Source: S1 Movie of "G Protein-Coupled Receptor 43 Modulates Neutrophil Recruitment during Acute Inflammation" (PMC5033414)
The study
The authors use intravital microscopy of the small intestine in living, anaesthetised mice, together with chemotaxis assays, to test what GPR43 (a receptor for short chain fatty acids) and dietary fibre do in neutrophil recruitment during acute inflammation.

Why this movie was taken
It shows a wildtype (C57BL/6J) mouse 4 h after intraperitoneal LPS (0.5 mg/kg), and is the comparison for a matching movie of a Gpr43-/- mouse. Part of the jejunum was externalised and post-capillary venules were imaged by spinning-disk confocal microscopy with a 20x objective. Neutrophils are red (PE anti-Ly6G) and endothelium is green (FITC anti-CD31), both antibodies given intravenously. Single panel. The caption gives recording at 25 'fpm' (probably frames per minute, about 2.4 s per frame) and playback at 7 fps; the methods give 100 frames per movie. There is no printed clock or scale bar.

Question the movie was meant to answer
How do neutrophils inside the intestinal vessels of a wildtype mouse behave 4 h after LPS, whether and how fast they move, and how they interact with the vessel wall?

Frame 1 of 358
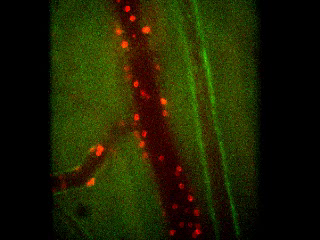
Neutrophils leave blood mainly through post-capillary venules, and this movie looks at that step in a wildtype jejunum 4 h after LPS. In other inflamed venules, LPS acting through TLR4 makes endothelium display selectins, which catch neutrophils and let them roll. Chemokines then activate β2 integrins, which bind ICAM-1 and stop the cells, so they can crawl and sometimes cross the wall. GPR43, which senses short chain fatty acids made from fibre by gut bacteria, could tune any of these steps, so this animal sets the normal pattern for comparison with the knockout.

The venule is already well populated: Ly6G-labelled neutrophils, mostly round, line both margins of the main vessel and of the side branch joining it, some in pairs or small clusters. Others lie over the lumen, either carried in the blood or touching the wall above or below the focal plane. The neighbouring vessel, with sharper CD31-labelled walls, holds no obvious neutrophils and is probably an arteriole, which fits recruitment being specific to venular endothelium. I see no clear neutrophils out in the tissue. A single frame cannot separate rolling from firmly adherent cells; how far each moves in the coming frames will.

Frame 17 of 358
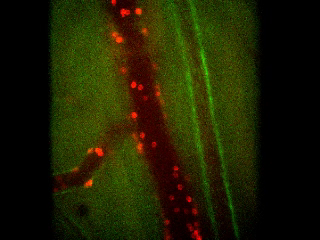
The venule wall is now separating its neutrophils into two groups: cells held firmly and cells rolling slowly. Along the margins and over the lumen, several neutrophils advance about two to four cell diameters, all in one direction, from the crowded end past the side branch. Neighbours beside them, and the clusters in the branch, barely move. One bright margin spot proves to be two cells: one moves on and the other stays.

The shared direction suggests that blood flow pushes the movers. Each recorded frame is shown three or four times, so this took roughly 10 s, or about 2–4 µm per second if a neutrophil is 9 µm across: faster than typical crawling, and far slower than blood. In other inflamed venules such slow rolling depends on selectins with partly activated LFA-1, while fully activated β2 integrins hold arrested cells; probably both operate here.

The tracked cells over the lumen move too slowly to be blood-borne, so they must be on the wall above or below focus. No crossing into tissue is visible.

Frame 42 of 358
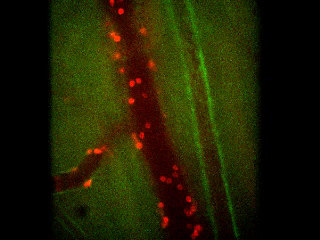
The venule's neutrophils switch between slow and fast phases, so firm hold and slow rolling look like states one cell can move through, rather than two fixed groups. One bright cell on the wall facing the branch side advances quickly, nearly pauses, then jumps forward until it overlaps a dim, stationary neighbour. Another, over the lumen, rolls more evenly, passing an arrested cell at the branch mouth and covering about three cell diameters, perhaps 1–2 µm per second on the earlier time estimate.

All clear movers still travel the same way, past held neighbours. In one pair, a cell slips about one diameter past its stationary partner. Under similar flow, such differences probably reflect how many selectin and integrin bonds each cell has formed, and how fast these break.

A neutrophil newly appears on the branch-side margin, either captured from blood or rolled in unseen. Most arrested cells hold their places, and none visibly leaves the vessel.

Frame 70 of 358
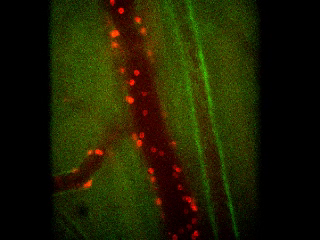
The side branch is feeding neutrophils into the main venule. One cell appears at its mouth, joins the near margin and rolls in the same direction as the others until it reaches a held cell. It is not the dim neutrophil that had slid out at the edge of the branch cluster: that cell is still beside the cluster when the first is at the mouth, and only afterwards moves off and fades from focus. So the branch probably supplies both fresh arrivals and cells let go from its own wall. Converging flow strengthens the case that this is a venule.

Rolling is stop-and-go for individual cells. Of two neighbours over the lumen, one surges ahead and slows, then the other nearly catches up. On the near margin below the branch, a rear cell closes on its neighbour; both then run about five diameters late in the interval, about 6 µm per second on the earlier estimate. Because neighbours surge at different times, local bond breakage and re-formation probably matter more than a general flow change.

The trio beside the branch mouth holds throughout, and another roller passes an arrested cell on the far side. None visibly crosses the wall.

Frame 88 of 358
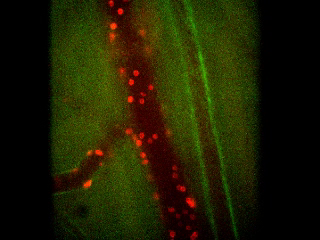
The side branch is now visibly delivering neutrophils: a dim cell brightens as it comes into focus at the branch mouth, stopping short of the held trio. It may be the cell that earlier left the branch cluster, though it is too faint in between to follow. Behind it a second Ly6G-labelled object moves along the branch wall, but at about half a neutrophil's width it is probably a cell fragment or a cell mostly out of the focal plane. The arrival supports the earlier reading of converging venules.

In the main vessel, nearby cells differ in how strongly they brake. Of two over the lumen, the rear one draws level and then overtakes, covering about three cell diameters to its neighbour's less than two. The near-margin pair rolls steadily together, perhaps 2 µm per second on the earlier estimate, toward the trio, which holds.

Holding can also end abruptly. The brighter cell leaves a far-margin trio while its two dimmer companions remain. About then a bright neutrophil appears downstream and runs over two diameters in roughly one recorded step. It may be the same cell, re-engaging after its bonds broke, or one caught from blood; I cannot link them. Still none visibly crosses the wall.

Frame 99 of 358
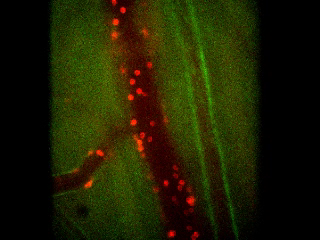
The branch-derived neutrophil completes its entry into the main venule: the cell that paused at the branch mouth advances nearly two diameters along the margin, joining just downstream of the held trio.

That trio still holds, and the near-margin rollers close on it, the leader finally touching its rear cell. The pair covers only about one diameter, slower than before. Contact may be slowing them, or the endpoint of their run may be chance; low or disturbed shear at the confluence could also favour adhesion.

Elsewhere rolling continues unobstructed. A far-side cell over the lumen covers nearly four diameters at an almost even pace, roughly 4 µm per second on the earlier estimate, while another slips past a stationary dim neighbour. Upstream, a neutrophil seems to jump about three diameters in one recorded step, then brakes sharply, as expected if new bonds form after others break. None visibly crosses the wall.

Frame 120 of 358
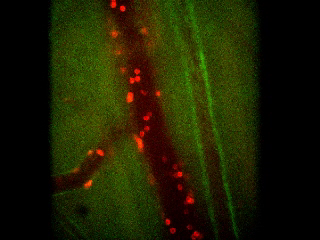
Rolling neutrophils are being slowed or stopped where other cells already sit on the venule wall. The bright cell just downstream of the branch mouth rolls evenly for over three diameters, about 2 µm per second on the earlier estimate, until it touches a held neighbour and barely advances further. The follower that reached the trio creeps less than one diameter and stays pressed against it. Over the lumen, another cell rolls two diameters and stops among held cells.

The fastest roller seems to cover about eight diameters at 6–7 µm per second, then brakes to roughly a third of that near a slower cell opposite the branch mouth. Meanwhile a far-side cell speeds up past a held one and leaves the field, so slowing is local. Shared patches of ligand-rich endothelium, or L-selectin–PSGL-1 contacts between neutrophils, could explain this; overlap in depth could exaggerate some contacts. Branch-held cells stay put, and none visibly crosses the wall.

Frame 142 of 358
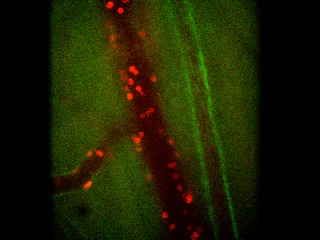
The resident group at the branch mouth finally loosens, so even long-held adhesion here is reversible. One bright cell disappears from it just as a similar one appears three to four diameters ahead on the same margin, in the very next recorded step. If they are one cell, it moved at roughly 11–15 µm per second, then slowed to about 6 before reaching the next margin cluster. It surfaces level with the branch mouth, so a cell just delivered by the branch cannot be excluded. Two cells from that cluster then seem to advance while one stays at its edge; collision might help free them, though identities are uncertain once cells touch.

Over the lumen, a dim roller makes its fastest move early, brakes progressively and draws up beside a stationary cell. A brighter cell leaves that same site and stops beside another. Other rollers on the far side keep their own paces through these moments, so a general flow change is unlikely and local bonding remains the better explanation. Branch cells stay held, and none visibly crosses the wall.

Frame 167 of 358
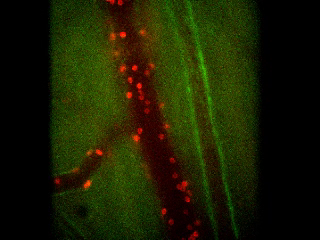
Release from a group does not depend on the whole group letting go: each neutrophil on the venule wall gives way according to its own bonds. A bright cell over the lumen starts pressed against a partner, peels away and rolls about five diameters downstream, roughly 3 µm per second on the earlier estimate, while the partner and neighbouring cells hold. A dim trio splits similarly: one cell stays put, one advances about a diameter and stops, and one rolls over two diameters, braking as it nears held cells.

Contact is not required for braking, nor does a crowd always stop a roller. Another dim neutrophil covers about nine diameters, passing that trio before slowing near the far margin. Two far-margin cells also roll four to six diameters.

The long-distance roller brakes steadily while the far-margin cells keep or gain pace, so these movers share no common surge of the kind a flow change would produce. Another neutrophil brightens far upstream in the branch, whose held cells remain. None visibly crosses the wall.

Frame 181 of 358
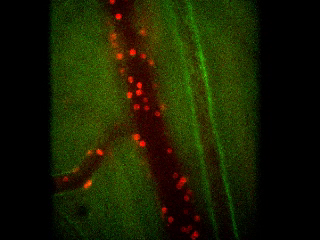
A held neutrophil at the branch mouth loses one partner and gains another, so the wall cluster keeps its size while its members change. The partner peels away and rolls over three diameters, reaching the edge of the upstream-arrived group on the same margin. Meanwhile a bright neutrophil appears within one recorded step farther back, either caught from blood or slipped quickly from elsewhere. It then rolls about five diameters at an almost even pace, roughly 6 µm per second on the earlier estimate, and draws up against the held cell. Whether it will brake there cannot yet be judged.

Farther along, a bright cell over the lumen stays nearly still, then surges over two diameters, while its neighbour makes its largest move earlier. This staggered timing again favours local bond failure over a flow pulse. A near-margin spot resolves into two cells, one rolling and one held. In the branch, a dim neutrophil advances about one diameter past held cells. None visibly crosses the wall.

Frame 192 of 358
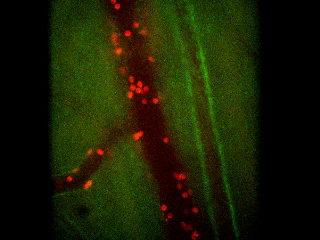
The neutrophil that reached the branch mouth now brakes but is not captured. It takes about 7 s, on the earlier time estimate, to slip roughly one and a half diameters from behind the held cell to just ahead of its flank, at perhaps 2 µm per second instead of about 6. Its held neighbour stays put, so contact probably obstructs the roller or adds brief bonds without arresting it.

The cluster over the lumen shows the same principle. One neutrophil creeps up to a held cell, touches it, then moves fastest after passing it, coming to lie among other slow cells. A dimmer neighbour surges in that same last step, but another slows then, which argues against a simple flow pulse. Farther downstream, a neutrophil rolls almost evenly for nearly five diameters, about 6 µm per second, and passes a held far-margin cell without stopping.

In the branch, a neutrophil advances about half a diameter while its neighbours hold. None visibly crosses the wall.

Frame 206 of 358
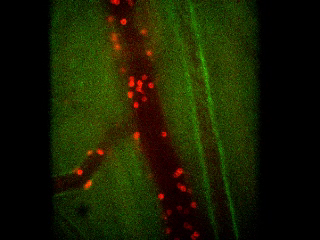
The neutrophil that slowed at the branch mouth recovers its speed once past the held cell, so that braking was a brief local obstruction or a few short-lived bonds. It pulls free, then rolls almost evenly for nearly five diameters, about 5 µm per second on the earlier estimate, toward the cluster over the lumen. The held neighbour stays put, and other rollers in the vessel keep much slower paces, so a flow change is an unlikely cause.

The cluster again trades members. A roller advances steadily along its far side at perhaps 2 µm per second, while a dim cell works past its neighbours and emerges ahead. Another creeps less than a diameter until it presses against a held cell. On the margin ahead, a dim neutrophil probably peels off the front of a group whose other members barely move.

In the branch, the advancing neutrophil speeds up over about two diameters and draws beside a held cell. None visibly crosses the wall.

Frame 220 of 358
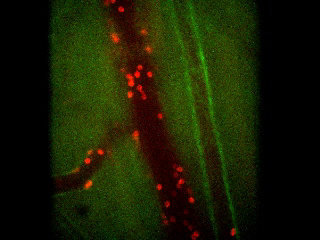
The neighbouring vessel, until now without obvious neutrophils, briefly holds one on its wall, and it travels opposite to the venular cells. The neutrophil appears within one recorded step at the wall farther from the venule, then moves about two and a half diameters along it, perhaps 4–5 µm per second on the earlier estimate. Opposite flow fits an arteriole running beside its venule, although a venule draining the other way remains possible. Such slow travel implies wall contact, so my first suggestion of venule-specific recruitment should become strong venular preference. In most other tissues arterioles support little or no leukocyte adhesion (PMC5438556), so one passing roller in the whole vessel would still fit.

In the venule, the roller that recovered its speed brakes again on touching a held cell, stays pressed there, then probably slips ahead to the next pair. Another neutrophil leaves a stack over the lumen while the others remain. In the branch, the recently paused cell leaves its dim partner and rolls about two diameters toward held cells. None visibly crosses the wall.

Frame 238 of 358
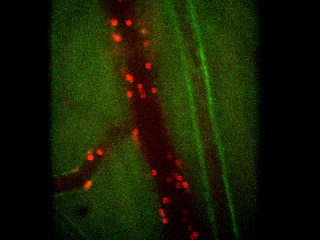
The venule's upstream-fed cluster partly empties: three neutrophils roll off together while the cells just behind them hold, so adhesion here is turnover rather than accumulation. Two over the lumen run about nine diameters or more, roughly 7–10 µm per second on the earlier estimate and among the fastest rolling so far, and the leader reaches the edge of the field. A third peels from its margin partner, which advances only about half a diameter. Their nearly simultaneous departure could reflect mutual disturbance or a brief flow change, but the held neighbours show that bond strength still decides who moves.

Ahead on that margin, a bright neutrophil leaves a dim, held companion, and the third roller brakes beside that companion, taking the vacated place. A site that looks constantly occupied has therefore changed its cell.

Along the far margin, a neutrophil rolls over four diameters while one ahead manages about one and a half. The neighbouring vessel's neutrophil continues opposite to venular flow and leaves view. None visibly crosses the wall.

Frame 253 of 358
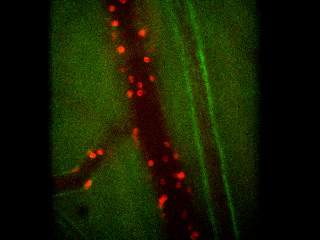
Slow rolling carries most of the moving neutrophils forward only about one to two diameters, roughly 2 µm per second on the earlier estimate, so clusters on the venule wall tighten where rollers meet held cells. On the near margin upstream, two rollers draw up behind a held neutrophil and form a compact trio. Over the lumen, another presses into a held pair. On the far margin downstream, a rear cell closes on its slower neighbour until they overlap, though they may lie at different depths.

Elsewhere adhesion lets go. The roller that had taken the place beside a dim, held companion now moves ahead of it, so that site turns over again. Farther back, a bright neutrophil leaves its partner, draws level with another dim held cell, then covers over two diameters in about one recorded step. Its neighbours barely move, which again points to sudden failure of that cell's own bonds.

Branch neutrophils mostly hold, one shifting about half a diameter. None visibly crosses the wall.

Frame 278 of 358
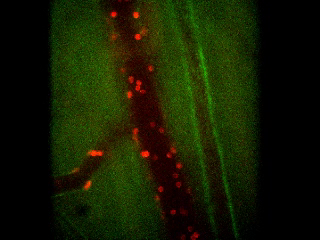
Contact between neutrophils on the venule wall proves temporary, because the compact trio upstream on the near margin comes apart. One bright cell, probably from behind, slips past its partners and rolls about seven diameters, while the other two creep roughly one diameter each, so neither is fully arrested. It moves at about 5 µm per second on the earlier estimate, roughly halves its speed on reaching a slower neighbour, then draws level with it. Cell contact or a stickier wall patch could explain the braking.

The overlapping far-margin group also splits. A neutrophil breaks free, jumps nearly two diameters in about one recorded step, and brakes beside another cell; a brighter companion creeps forward while a dim one holds. This fits bonds failing and re-forming cell by cell. Over the lumen, a dim neutrophil rolls about five diameters and overtakes a slower cell.

Downstream, several rollers pass held cells or leave view. The branch-mouth and branch groups hold, and none visibly crosses the wall.

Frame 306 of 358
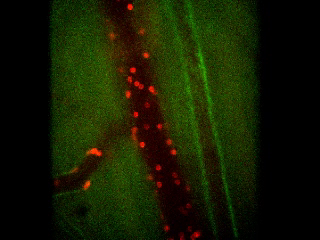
The brake imposed by the venule wall can ease abruptly: a neutrophil rolls evenly, slows beside held cells, then runs on several times faster. The two bright neutrophils that had drawn level on the near margin separate. One rolls nearly three diameters at about 2 µm per second on the earlier estimate, dropping to little over 1 alongside the held branch-mouth cells. It then covers about three diameters in two recorded steps, roughly 6 µm per second. Its partner creeps only about one and a half diameters, and the held cells stay.

On the far margin, a neutrophil overtakes its neighbour and covers over two diameters during the same two steps. Steadier rollers keep their usual pace then, so a general rise in flow is an unlikely cause. The two accelerations point instead to each cell's last slowing bonds breaking under load.

Over the lumen, a dim roller covers about six or seven diameters and touches a slower one ahead, while a third lags. The branch groups hold, and none visibly crosses the wall.

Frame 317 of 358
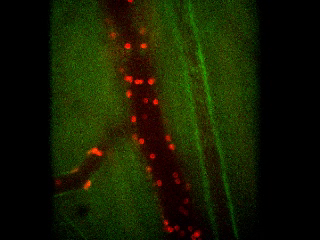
The brake on a rolling neutrophil again depends on its own contacts, and it fails in steps. The near-margin cell that had sprung free past the branch mouth advances about two diameters, nearly pauses against a held cell, then probably jumps over three more within one recorded step. It lands beside the next slow neighbour, while the held cell it passed barely moves. On the far side, another neutrophil covers about four diameters at a nearly even pace, about 5 µm per second on the earlier estimate, so a general flow surge is an unlikely cause of the jump.

Behind them, the upper cell of the branch-mouth pair lets go and moves nearly two diameters as its partner holds: that group turns over once more. Over the lumen, a rear cell draws level with its slower mate, which probably still has more bonds to the wall. Upstream, arriving neutrophils gather beside a slow margin cell. The branch cells hold, and none visibly crosses the wall.

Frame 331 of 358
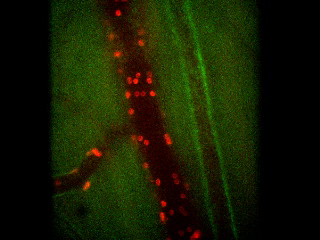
Groups on the venule wall disperse because each neutrophil keeps its own balance of bonds, even among touching cells. A near-margin doublet past the branch mouth splits: one cell rolls more than four diameters, about 4 µm per second on the earlier estimate, slipping past a dim, held cell, while its partner stays. Two overlapping pairs beside it also open by about one diameter as the leading cell creeps ahead.

Behind them, a dim roller over the lumen covers four diameters and draws level with a slower cell that moves little more than one.

Groups also refill. A neutrophil rolls over two diameters to the branch-mouth pair and comes to rest close against it, making three again. On the far margin a rear cell closes on a slower neighbour, and upstream one leaves the gathered cells while others remain. With such mixed paces side by side, flow changes probably matter little. Branch cells hold, and none visibly crosses the wall.

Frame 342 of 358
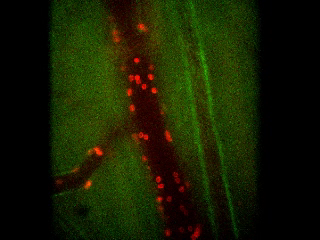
Rollers starting almost side by side make a natural test of what sets their speed: similar flow should push both, yet they separate. Over the lumen, one of two dim, touching neutrophils covers nearly two diameters and presses against a slow cell, while its partner covers about one. The bright cells flanking them shift little beyond tissue drift, so they are effectively held. Different bond numbers probably explain this, although small differences in depth could alter local shear.

Held cells elsewhere gather company. On the near margin upstream, a neutrophil rolls over two diameters, about 3 µm per second on the earlier estimate, and draws up behind a held cell. Behind it a doublet opens as its leader outruns its mate. At the branch mouth the third cell closes on its neighbour, tightening the trio.

Far downstream, a bright roller overlaps a slower far-margin cell and then edges ahead, so contact again slows without trapping. Branch cells hold, and none visibly crosses the wall.

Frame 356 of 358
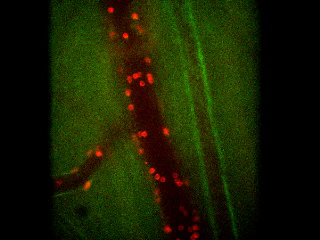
The movie nears its end with venular neutrophils still exchanging free and held states. At the downstream end, the brighter of two near-margin cells draws level with its dim mate, then runs about five diameters in all; on the opposite side, another bright cell leaves dim companions. Over the lumen, a roller gains speed over more than four diameters, about 4 µm per second on the earlier estimate.

Meanwhile a far-margin roller closes on a held cell, slowing as they touch. Upstream on the near margin, two cells separate as a third rolls over three diameters and draws up behind them. The branch-mouth trio and branch cells hold.

Over these few minutes, wildtype neutrophils mainly roll slowly downstream with reversible stops. The rollers stay round, while two cells held in the branch lie drawn out along its wall, as expected of firm, spread adhesion. None visibly crosses the wall, though such a short recording could miss this, and intravenous antibody may poorly label cells already in tissue. GPR43's contribution needs the knockout comparison.

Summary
Four hours after LPS, the wildtype jejunal venule works as a reversible trap for neutrophils. From the start, Ly6G-labelled cells lined its wall, some held and others rolling slowly in one shared direction. The movie shows 100 recorded frames, each repeated three or four times, so at 2.4 s per recorded step it lasts about 4 min. From about 30 s (frames 49–99) the side branch was delivering neutrophils into the main venule. From about 80 s, rollers often braked beside held cells, then many slipped past. At about 85 s (frames 124–142) and 150 s (frames 220–238), groups partly emptied, and others later refilled, so clusters persisted while their members changed. At the end, cells still exchanged rolling and held states; rollers stayed round, two branch-held cells lay drawn out along the wall, and none visibly crossed it. Neighbouring cells sped up and slowed at different times, which favours each cell's own bonds over flow changes. Selectin bonds with partly activated integrins probably slow the rollers, and fuller integrin activation probably holds the rest, but the movie shows no molecules beyond the two markers.

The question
The movie answers this partly. Wildtype neutrophils mainly roll slowly along the venule wall, stop reversibly and pause beside other cells, while a minority stay put throughout. Taken over about 7 s at a time, tracked cells were effectively held about a third of the time; when moving, they typically went about 1 µm per second (middle half 0.5–2), with runs of 4–10 µm per second and rare faster jumps. These values assume a 9 µm neutrophil and the stated frame timing, since there is no scale bar. They fit slow rolling: neutrophils on E-selectin with ICAM-1 in a flow chamber roll at about 1.5 µm per second (PMC5098908). Frames 17–42 show rolling beside held cells, 99–120 braking, 124–142 and 220–238 release, and 1, 99, 192, 278 and 356 lasting adhesion in the branch. All clear movement is downstream; the slowest creeping cannot be separated from crawling along the flow. No exit is seen, but 4 min is short and intravenous antibody may miss tissue cells. GPR43's role needs the knockout movie.

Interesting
1. Main-venule groups re-form at the same places, near the branch mouth and just downstream of it (frames 99–356). This could mean ligand-rich endothelium, disturbed flow at the confluence, or capture by cells already there. In LPS-inflamed mouse intestine, macrophages touching venules create ICAM-1 hot spots that favour neutrophil adhesion (PMC10378177), and neutrophils can tether to one another through L-selectin and PSGL-1 (PMC5437312). I am fairly sure of the pattern, not the cause. Mapping macrophages, selectins and ICAM-1 alongside local flow, then blocking L-selectin or PSGL-1, would separate these.

2. Several branch neutrophils hold throughout (frames 1–356), two of them elongated along the wall, and one arriving cell creeps up and joins them (frames 163–278). Many main-venule cells leave, but a few of its wall sites also stay occupied, so the branch may differ only in degree. Lower shear or stronger integrin activation there could explain it. Tracking dwell times in many branches, with tracer beads for shear and LFA-1 or Mac-1 blockade, would test it.

3. One neutrophil moved slowly along the neighbouring vessel, opposite to venular flow (frames 213–227). This may be rare arteriolar rolling, but it is a single cell and the vessel's identity is unproven. Tracer beads and smooth-muscle labelling would identify the vessel, and P-selectin blockade would test the mechanism.

